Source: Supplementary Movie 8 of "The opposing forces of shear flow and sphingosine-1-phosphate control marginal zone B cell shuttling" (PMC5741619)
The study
The authors purify marginal zone B cells from mouse spleens, let them settle in flow chambers coated with integrin ligands, apply shear flow and track the cells, to test how flow, adhesion ligands and the blood lipid sphingosine-1-phosphate (S1P) affect their movement.

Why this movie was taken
It is one of eight movies covering four genotypes, each without or with S1P. Here the cells lack both Arhgef6 (the cytoskeleton regulator αPIX) and the S1P receptor S1PR3, and S1P is present. In the matching figure the coating is ICAM-1 (2.5 µg/ml), flow is 3 dyn/cm² and S1P is 200 nM. Single panel, grey transmitted-light image, wide-field microscope, ×10 objective. There is no fluorescent marker: the coloured dots and lines appear to be tracking overlays on individual cells, with colours only to tell tracks apart. Assays in the paper ran about 30 min; the movie has 240 frames, but frame interval, scale and flow direction are not marked in the frames.

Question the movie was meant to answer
How do marginal zone B cells lacking both genes move under shear flow when S1P is present?

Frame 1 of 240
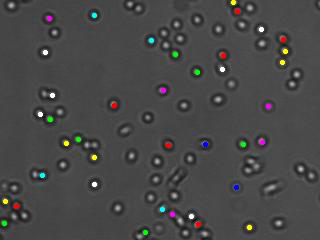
These are marginal zone B cells, the splenic lymphocytes that sit where blood leaves the marginal sinus, so that they sample antigens under shear. To hold their place they grip ICAM-1 through the integrin LFA-1, and to move they must couple that grip to a polarised actin cytoskeleton. αPIX, an exchange factor for Rac and Cdc42, is known from other work to help organise that coupling. S1P in blood draws these cells toward the marginal zone, with S1PR1 and S1PR3 as their main receptors. These cells lack αPIX and S1PR3, but should still be able to sense S1P through S1PR1. The experiment asks whether they hold on, crawl with or against the flow, or are dragged along when S1P is present.

At the start, most cells have settled on the coating as compact, round bodies, singly or in small touching groups, with no leading edge resolved at this magnification. A round outline does not show whether LFA-1 is engaged; only resistance to displacement will. Two elongated profiles could be polarised cells, touching pairs, or cells swept along during the exposure. The tracked cells carry dots without trails, so neither movement nor direction can be judged yet.

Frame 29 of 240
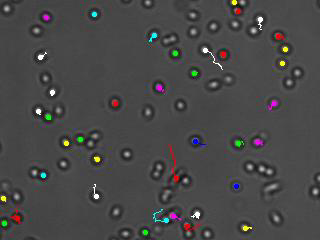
Most of these cells are now shown to be anchored: under the applied flow, the majority of tracked cells have moved less than about one cell diameter, so LFA-1 is probably gripping ICAM-1 firmly enough to resist drag. A minority migrate, and not yet in a shared direction. One cell leaves an immobile neighbour along a bent path, a few others end on the opposite side of their starts, and another doubles back in a hook. Passive drag would carry cells one way, so this looks like active crawling, with actin-driven protrusion coupled to adhesion turnover. Some motility therefore survives without αPIX and S1PR3, though only the other genotypes can show whether it is altered.

Adhesion may also fail. The farthest-travelling cell starts slowly, speeds up, and by about frame 20 is lost as a separate outline where it meets an elongated profile. It may have been released into the flow or may overlie the profile. Its marker then rests on that profile, which has been in place since frame 1, so it no longer reports a crawling cell. Touching cells rearrange, as when a compact trio opens into a row. Both elongated profiles stay put, which rules out cells swept along during exposure.

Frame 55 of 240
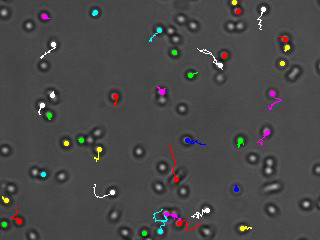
These cells keep crawling without holding a direction from step to step, so they lack a stable heading even though their motility works. The clearest case is the cell that had gone furthest from its immobile neighbour: it slows, reverses after about frame 38 and retraces most of its path by about frame 46, then slows again beside that neighbour. Another cell turns sharply and extends its path sideways, while a third doubles back.

Each reversal probably means the old front collapses and a Rac/Cdc42-driven front forms elsewhere, with LFA-1 adhesions remade behind it. Wild-type cells filmed in the same study without S1P also follow winding paths, so turning alone need not come from αPIX loss. Drag could assist one leg of a reversal, but not both.

Many cells remain anchored, though more have now moved beyond a cell diameter, in differing directions. Contacts are loose: cells beside the immobile elongated profile come and go, pairs swivel, and a row of three separates into a single cell and a pair.

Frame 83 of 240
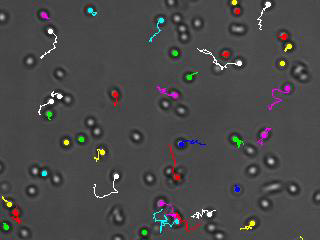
The motile cells keep choosing new fronts, and each new heading can start from a pause. The cell that had retraced its path idled beside its immobile neighbour until about frame 69, then moved off the far side in a burst of roughly one cell diameter by frame 74 before slowing. This stop-and-go fits waiting for a new actin front to form and old LFA-1 bonds to release. Two other cells bend their paths sharply without visible detachment, and another begins backtracking after frame 78, so no common drag carries them along.

A lean is nevertheless starting to show in the net positions: of the tracked cells now more than a diameter from their start, about two thirds lie toward the same edge of the field and only a few toward the opposite one. Flow may be biasing the turns, although the count is still small.

Some tracked cells have barely moved since the start while others beside them roam, suggesting cell-to-cell differences in adhesion or polarity. Contacts continue to form and break: two untracked cells close in on the immobile elongated profile, an untracked pair separates, and a cell leaves the lower cluster, where track identities are less certain.

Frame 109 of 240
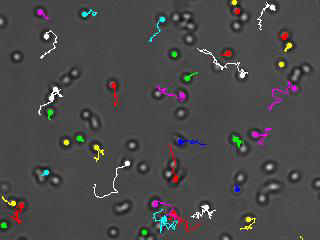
These cells still anchor and crawl independently rather than yielding to the flow. The clearest evidence is a pair of neighbours that move apart in opposite directions between about frames 87 and 100, which a common drag force cannot explain. Motile cells also keep turning: the one that had retraced its path bends away from its immobile neighbour, covers most of that step by frame 92, then nearly pauses. Another makes a sharp turn after frame 92 but keeps advancing, so a change of heading does not always need a stop. Rac/Cdc42 activity probably moves to a new part of the cell edge while enough LFA-1 bonds hold.

The wandering still adds up unevenly: about two thirds of the tracked cells displaced by more than a diameter now lie toward the same edge of the field, which suggests a weak directional bias on top of frequent turns.

Two untracked cells remain close to the immobile elongated profile and shift around it, so they crawl beside an obstacle without being held fast. Elsewhere, an untracked cell comes up against a pale immobile body, which lacks the dark rim of the other cells, and leaves it in place; that body may not be a normally adherent cell.

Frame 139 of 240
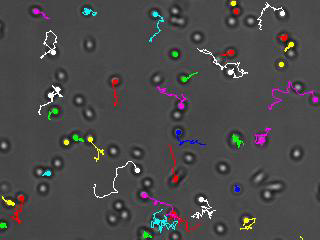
These cells restart from rest and choose new headings, so a pause need not mean lost polarity. One pauses between about frames 114 and 124, then turns and advances as an untracked neighbour crawls past it the opposite way; they come close around frame 129 and separate without sticking. Uniform drag could not move both. Another cell idles until about frame 124, then doubles back across its old path, and a third steps sideways between frames 129 and 134 and halts again. Renewed Rac/Cdc42-driven protrusion probably starts each episode, perhaps through exchange factors other than αPIX.

Two untracked cells that had sat against the immobile elongated profile leave it in different directions by frame 139. The profile itself does not change, so it is better read as a fixed body or surface feature than as a cell that arrested on contact.

Contacts stay temporary: one untracked pair splits toward opposite sides, while another pair opens and a single cell joins it. Despite the turning, most cells displaced by more than a diameter still lie toward the same edge of the field.

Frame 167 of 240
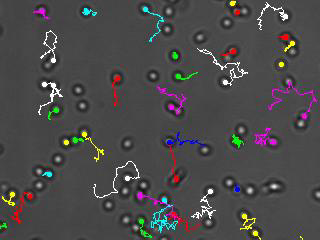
Two of these cells that had circled within small patches now leave them, so confinement can be a temporary state. This qualifies my earlier idea that mobility differences between cells are stable. The cell below the central group works its way out from about frame 144. Another leaves its tangled path gradually by frame 167, although a long-confined neighbour stays. With the coating presumably unchanged, each probably stabilised one protrusion after several competing ones.

Heading still varies: a cell near the centre backtracks by frame 144, rests, then creeps sideways as an untracked cell below it crawls the opposite way, again arguing against common drag. Another stalls beside untracked neighbours until about frame 162, then turns back in a burst of nearly one cell diameter. The contact may have prompted this turn, but a spontaneous new Rac/Cdc42-driven front is equally possible.

Elsewhere, one pair merges into a single outline near frame 153 and then reopens, suggesting close overlap or crawling past; track identity is less certain there.

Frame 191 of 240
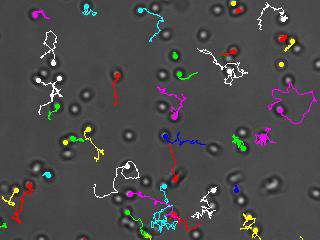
These cells can loop through ground they have already covered, so their turning explores the surface rather than following a fixed heading. One cell curls back inside its own loop from about frame 175 to 191. Probably the Rac/Cdc42-driven front drifts sideways while LFA-1 bonds are renewed, giving a turn without loss of grip.

The wide circuit near the long-anchored cell is probably the work of two cells. A darker-rimmed untracked cell crawls up to the paler roaming cell and touches it, and between frames 171 and 173 the marker passes to the newcomer as the two outlines become one. The paler cell is no longer seen separately; it may overlap the newcomer or have been released. The cell under the marker then curves round toward the start of the circuit.

Confinement remains reversible: the cell that escaped its patch below the central group keeps going, advancing between one and two diameters after frame 175, while one at the rim of another tangled path returns by frame 175 as its neighbour edges outward. Two close tracked cells also spread to opposite sides, again unlike common drag.

One pair fuses in outline near frame 175 and reopens with the marker on the other cell, so a track swap is likelier than crawling past.

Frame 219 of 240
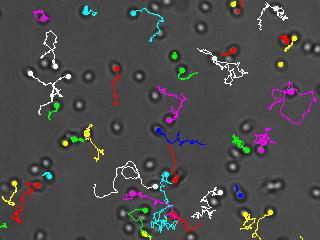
These cells can leave a looping phase for a sustained run, so persistence itself seems to switch within one cell. The cell that had curled inside its own loop breaks out around frame 200 and by frame 219 has advanced about two to three cell diameters along a gently bending path. It heads away from the edge toward which most cells have shifted, so any shared bias does not dictate individual runs. Probably one Rac/Cdc42-driven front now wins for longer, while LFA-1 bonds keep turning over beneath it.

The cell that escaped its patch climbs beside the immobile elongated profile by about frame 205, then turns back, veers toward that profile and retreats by frame 219. Meeting an obstacle may redirect the crawler, but its own unstable polarity could do the same.

The cell now carrying the roaming cell's marker crosses back over the wide circuit, another steadily retraces old ground, and a long-confined cell edges out of its tangle. Two nearby tracked cells keep spreading to opposite sides, again against passive drag. The late shift of the pale immobile body is not movement: its marker passes to a dark-rimmed neighbouring cell between frames 218 and 219.

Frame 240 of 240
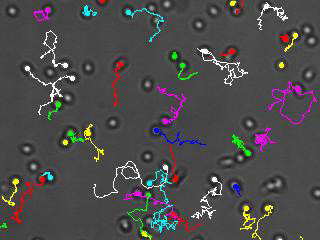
These cells still turn individually to the end, yet their wandering now adds up to a clear net shift. Among tracked cells followed reliably and displaced by more than a cell diameter, about 20 end nearer the same edge of the field than they began and only three the opposite way. In this last interval nearly all appreciable moves go that way. Anchored cells shift by less than about a third of a diameter, so field drift cannot explain it. The wild-type movie described by the authors as migration up the flow leans toward the same edge, so this is probably upstream.

The bias works through cells that still change course. The cell that broke out of its loop keeps moving until about frame 226, then turns nearly a right angle. Beside it, the cell that had climbed past the elongated profile curls back the opposite way, and they pass about a diameter apart without sticking. Such opposed movements fit separate Rac/Cdc42-driven fronts with renewed LFA-1 bonds.

Release from confinement can fail: the cell that had edged out of its tangle turns back from about frame 229 and is inside by about frame 233, whereas another leaves its small loop after frame 233.

Without αPIX and S1PR3, and with S1P present, these cells therefore keep adhesion, motility and a net heading. S1P is presumably uniform and gives no direction, so flow is the likelier cue.

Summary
Marginal zone B cells resist shear by gripping ICAM-1, presumably through LFA-1, and crawl by coupling that grip to actin-driven protrusion. At frame 1 most were compact and settled. By frame 29 most had held within a cell diameter while a few crawled along differing paths. Reversals and pauses followed (frames 38–83), and neighbours moved apart in opposite directions (87–100), so movement is active rather than passive drag. Some cells left small confined patches (144–167), closed loops (175–191) or broke into longer runs (200–219), while a few stayed anchored throughout.

Step by step the cells wander, but a lean is visible in net positions from about frame 83 and grows. By frame 240 about 20 of the 23 reliably followed cells displaced by more than a diameter end nearer the same edge of the field, and three end the opposite way. Untracked cells lean the same way, and anchored cells barely shift, so field drift cannot explain it. Repeated formation of Rac/Cdc42-driven fronts, biased by flow, probably underlies this.

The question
Marginal zone B cells lacking αPIX and S1PR3 stay attached under flow with S1P and crawl along bent, intermittent paths (frames 29, 55, 139, 191) that add up to migration toward one edge (frames 1 and 240). Flow direction is unmarked, but the wild-type movie, which the authors describe as migration up the flow, leans toward the same edge, so the net movement is probably upstream. T cells also crawl upstream on ICAM-1 through LFA-1 (PMC10651737). The authors describe upstream migration in this double mutant as unaffected by S1P. In the double-mutant movie without S1P, 13 of 14 displaced cells went the same way, with a larger mean shift (about two cell diameters against one), so direction is kept, though one movie each cannot exclude a weaker drift with S1P. Some markers passed between cells or onto immobile bodies, which limits counting.

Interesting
Directional bias emerges from wandering. Frequent turns hide the bias until start and end positions are compared (frames 1, 240), so flow may bias turning or front stability rather than set a heading. In T cells a raised tail has been proposed to steer like a wind vane (PMC10651737). I am fairly sure of the bias, not its cause. Reversing or stopping flow and measuring turning angles would test it.

S1PR3 may carry the S1P effect. In the movie of cells lacking only αPIX with S1P, displaced cells show no upstream lean (5 of 15 that way, 7 opposite), whereas these cells, which also lack S1PR3, keep it. This suggests that S1P disturbs upstream crawling through S1PR3, while the remaining receptors are not enough. Confidence is moderate, since it rests on one movie per condition and fits the authors' descriptions. Blocking or restoring S1PR3 during flow would test it.

Cells switch between confinement and travel. The cell below the central group circled locally until about frame 144, then left. Competing fronts may give way to one dominant front. Confidence in the switch is moderate, because markers in that crowded patch may have changed cells, and low for the mechanism. Imaging a Rac or Cdc42 activity reporter at higher magnification would test it.

